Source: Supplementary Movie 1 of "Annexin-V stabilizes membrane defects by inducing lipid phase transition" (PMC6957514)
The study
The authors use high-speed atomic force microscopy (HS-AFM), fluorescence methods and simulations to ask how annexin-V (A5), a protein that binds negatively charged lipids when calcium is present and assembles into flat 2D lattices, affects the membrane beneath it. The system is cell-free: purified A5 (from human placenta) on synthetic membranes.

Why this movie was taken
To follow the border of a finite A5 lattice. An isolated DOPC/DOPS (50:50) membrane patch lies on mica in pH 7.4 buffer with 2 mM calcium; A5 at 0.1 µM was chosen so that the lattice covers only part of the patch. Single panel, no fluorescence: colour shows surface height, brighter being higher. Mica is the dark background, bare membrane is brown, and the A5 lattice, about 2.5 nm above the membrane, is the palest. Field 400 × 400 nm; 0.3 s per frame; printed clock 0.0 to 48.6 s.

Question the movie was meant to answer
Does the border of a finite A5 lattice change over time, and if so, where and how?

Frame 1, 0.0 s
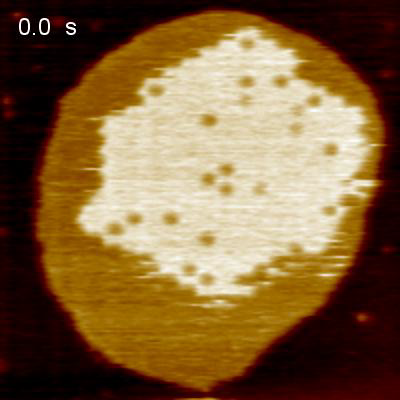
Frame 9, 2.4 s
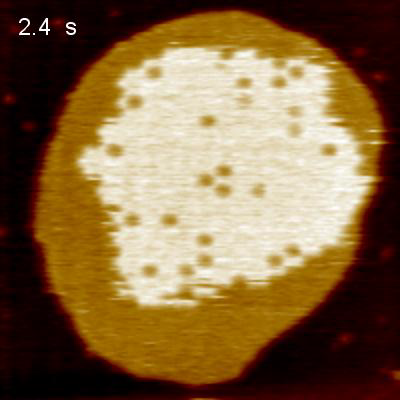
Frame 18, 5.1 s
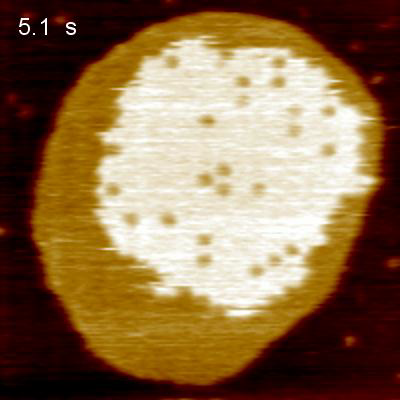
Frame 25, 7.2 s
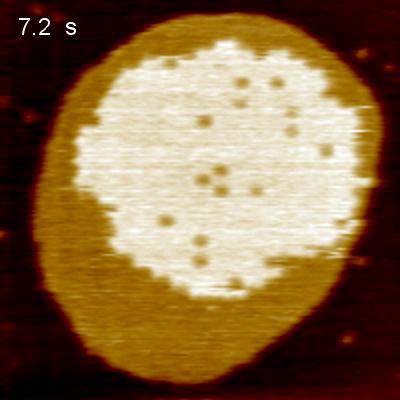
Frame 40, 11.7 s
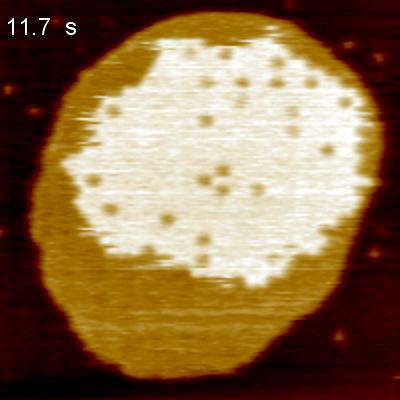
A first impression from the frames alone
Central trimers switch between present and absent almost only where the A5 border is within about one repeat; core vacancies stay open although A5 is in solution. Frames: the triplet and other core pits stay open throughout, while pits near every moving flank open, close and reappear at the same lattice positions. My earlier count found 375 switches, all but a handful with the border within one repeat, plus nine interior sites always open and 51 always closed. Established knowledge: a non-p6 trimer can occupy the gap in the p6 lattice. Inference: a complete cage may block entry and exit, so central trimers would pass through an incomplete cage, probably sideways from the membrane rather than from solution. Alternatives: core vacancies are blocked, solution filling is rarer than 48 s can show, or exchange is faster than a frame.

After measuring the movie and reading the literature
Holes in annexin lattice change only near edges
On one annexin-V sheet, 26 of 51 cells of the honeycomb gained or lost their central protein unit while the sheet's border was within about one repeat, and none of the same 51 did while it was farther away; in a second movie with more protein, 19 of 19 clear deep holes faded within about five seconds, so deep holes are probably not sealed.

Annexin-V trimers form a honeycomb on the membrane, and each cell can hold one further, loosely held trimer. Earlier HS-AFM work circled holes in such lattices as cells missing that trimer. Here all 37 minima found in the averaged image fall on one lattice. I scored each cell open or closed whenever its six surrounding trimers were present, and measured its distance to the border.

The observation holds in this one patch. Of 51 cells seen in both conditions, 26 switched while the border was near (56 of 2950 steps) and none while it was far (0 of 4300). Full-depth core pits did not fill in 1576 site-frames. The exceptions are one opening at 20-24 px and seven calls deeper, the seven all from half-depth pits at threshold. Nine threshold sets agree.

The explanation is less certain. No titration, force series or faster imaging exists, so cause and route are untested. Most border switches disappear when the cage must be intact in neighbouring frames, pointing to brief breaking and rebuilding. After visible rebuilding the cell was open in 60/239 cases if previously closed and 20/77 if previously open: no detectable memory. Against this reading, some switches persist with the cage intact three frames either side (7/325 and 13/2283 at 14-17 px), memory remains when only one or two trimers are lost, and open fractions fall from 25% after rebuilding to 15-17% in the core, so the core is not an exact copy of the rebuilding odds.

A finished cage is probably not a seal. In Movie 4, at twice the nominal protein, 19 of 19 strong deep pits exceed threshold at frame 77 and none at frame 82, as the patch reaches full coverage. The patch edge stays sharp, but interior noise and brightness fell, shallow dimples barely declined in number, and pit identity there is assumed. In Movie 7, 2 of 2 isolated pits stayed open for 13 s despite added protein while a pit beside the defect closed, so supply alone may not explain filling. Movies 5 and 6 were not scored.

Four core pits stay half-deep, and one cell became so after a notch reached it. An incomplete trimer is a guess.

The source paper traces only the outer contour of this movie (Fig. 2); I found no account of the pits in the text, figures and supplements as searched. Vacancies are known (PMC8217563). What is left as new is their switching near the border only and the lack of memory after rebuilding, provisional because a key 2016 paper could not be read. Stepping the protein concentration over one partial lattice, and varying tip force, would be decisive.

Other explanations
1. A complete cage blocks entry and exit; trimers pass sideways through an incomplete cage (first reader). For: 26/51 sites near against 0/51 far; Movie 7's 2 of 2 isolated pits. Against: 19 of 19 deep pits fade in Movie 4; PMC9778525 cites non-p6 trimers leaving the lattice when calcium falls. Sideways route untested. Absolute block about 15%; a partial barrier is not excluded.
2. Plain lattice disassembly and regrowth carrying the central trimer along. Not separable from the best explanation with these data; the paper already reports border turnover near 2 per s.
3. Tip-driven exchange at a weak border. Opening differs threefold between flanks, which the tip or the shape of the patch could cause. No force series. About 15%.
4. Exchange faster than a frame. Unlikely for full pits, whose depth is stable; possible for half-depth pits, whose line scatter is slightly raised in the four tested (0.045-0.057 against 0.039-0.044 for full pits).
5. Threshold or drift artefact. Against: 37/37 grid fit and nine threshold sets. About 2%.
6. Movie 4 fading is lost contrast, or the pits there are another defect. Against: patch edge stays 2.3-3.4 px wide from frame 77 and mica spots keep their contrast. For: interior noise fell from 9.7 to about 6-7 and lattice brightness from 217 to 202; counts of shallow dimples barely fell (55 at frame 78, 38-51 at frames 83-87) while deep ones fell from 22 to 2-6; the 19 were chosen for depth in frames 75-78; my lattice fit there failed; frames are 1 s apart, so short cage breaks are unseen. About 20%.

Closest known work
PMC8217563 (opened by keyword) is nearest: HS-AFM of A5 crystals circles holes as vacancies of loosely bound non-p6 trimers. Same: identity and existence of the pits. Left as new: which sites switch, as a function of distance to the border, and the loss of memory after rebuilding, in one patch.
PMC9778525 (opened by keyword): the N-terminus affects insertion of non-p6 trimers; cites their dissociation as calcium falls. Differs: no site-by-site exchange in the passages read.
PMC6255864 (opened by keyword): rotation of the non-p6 trimer, dwells 13-96 ms; not exchange in the passages read.
PMC6957514 (source): border turnover of the same patch, no vacancies.
PMC7661283 (keyword): only a reference to Miyagi 2016.
PMC13088367 (search opening only, not opened): hydration and rotation.
Miyagi et al. 2016 (Nature Nanotechnology), the likeliest place for related kinetics, was not read, so novelty is provisional.

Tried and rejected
Drift by phase correlation failed in some frames; replaced by template tracking. Raw switch total as evidence: rejected, 128 to 595 depending on criteria. Deep switches traced to half-depth pits at threshold. Lattice fit to Movie 4 pits ran to 11.8 px, close to the lower search limit of 11.5, and was not used. Automatic minima in Movie 7 mix texture with pits; only full-depth pits were used. My first wording that all 19 Movie 4 pits were open at both frames 76 and 77, and filled only after coverage was complete, was too strong: 16 of 19 pass at frame 76, and patch area still rose about 3% after frame 77.

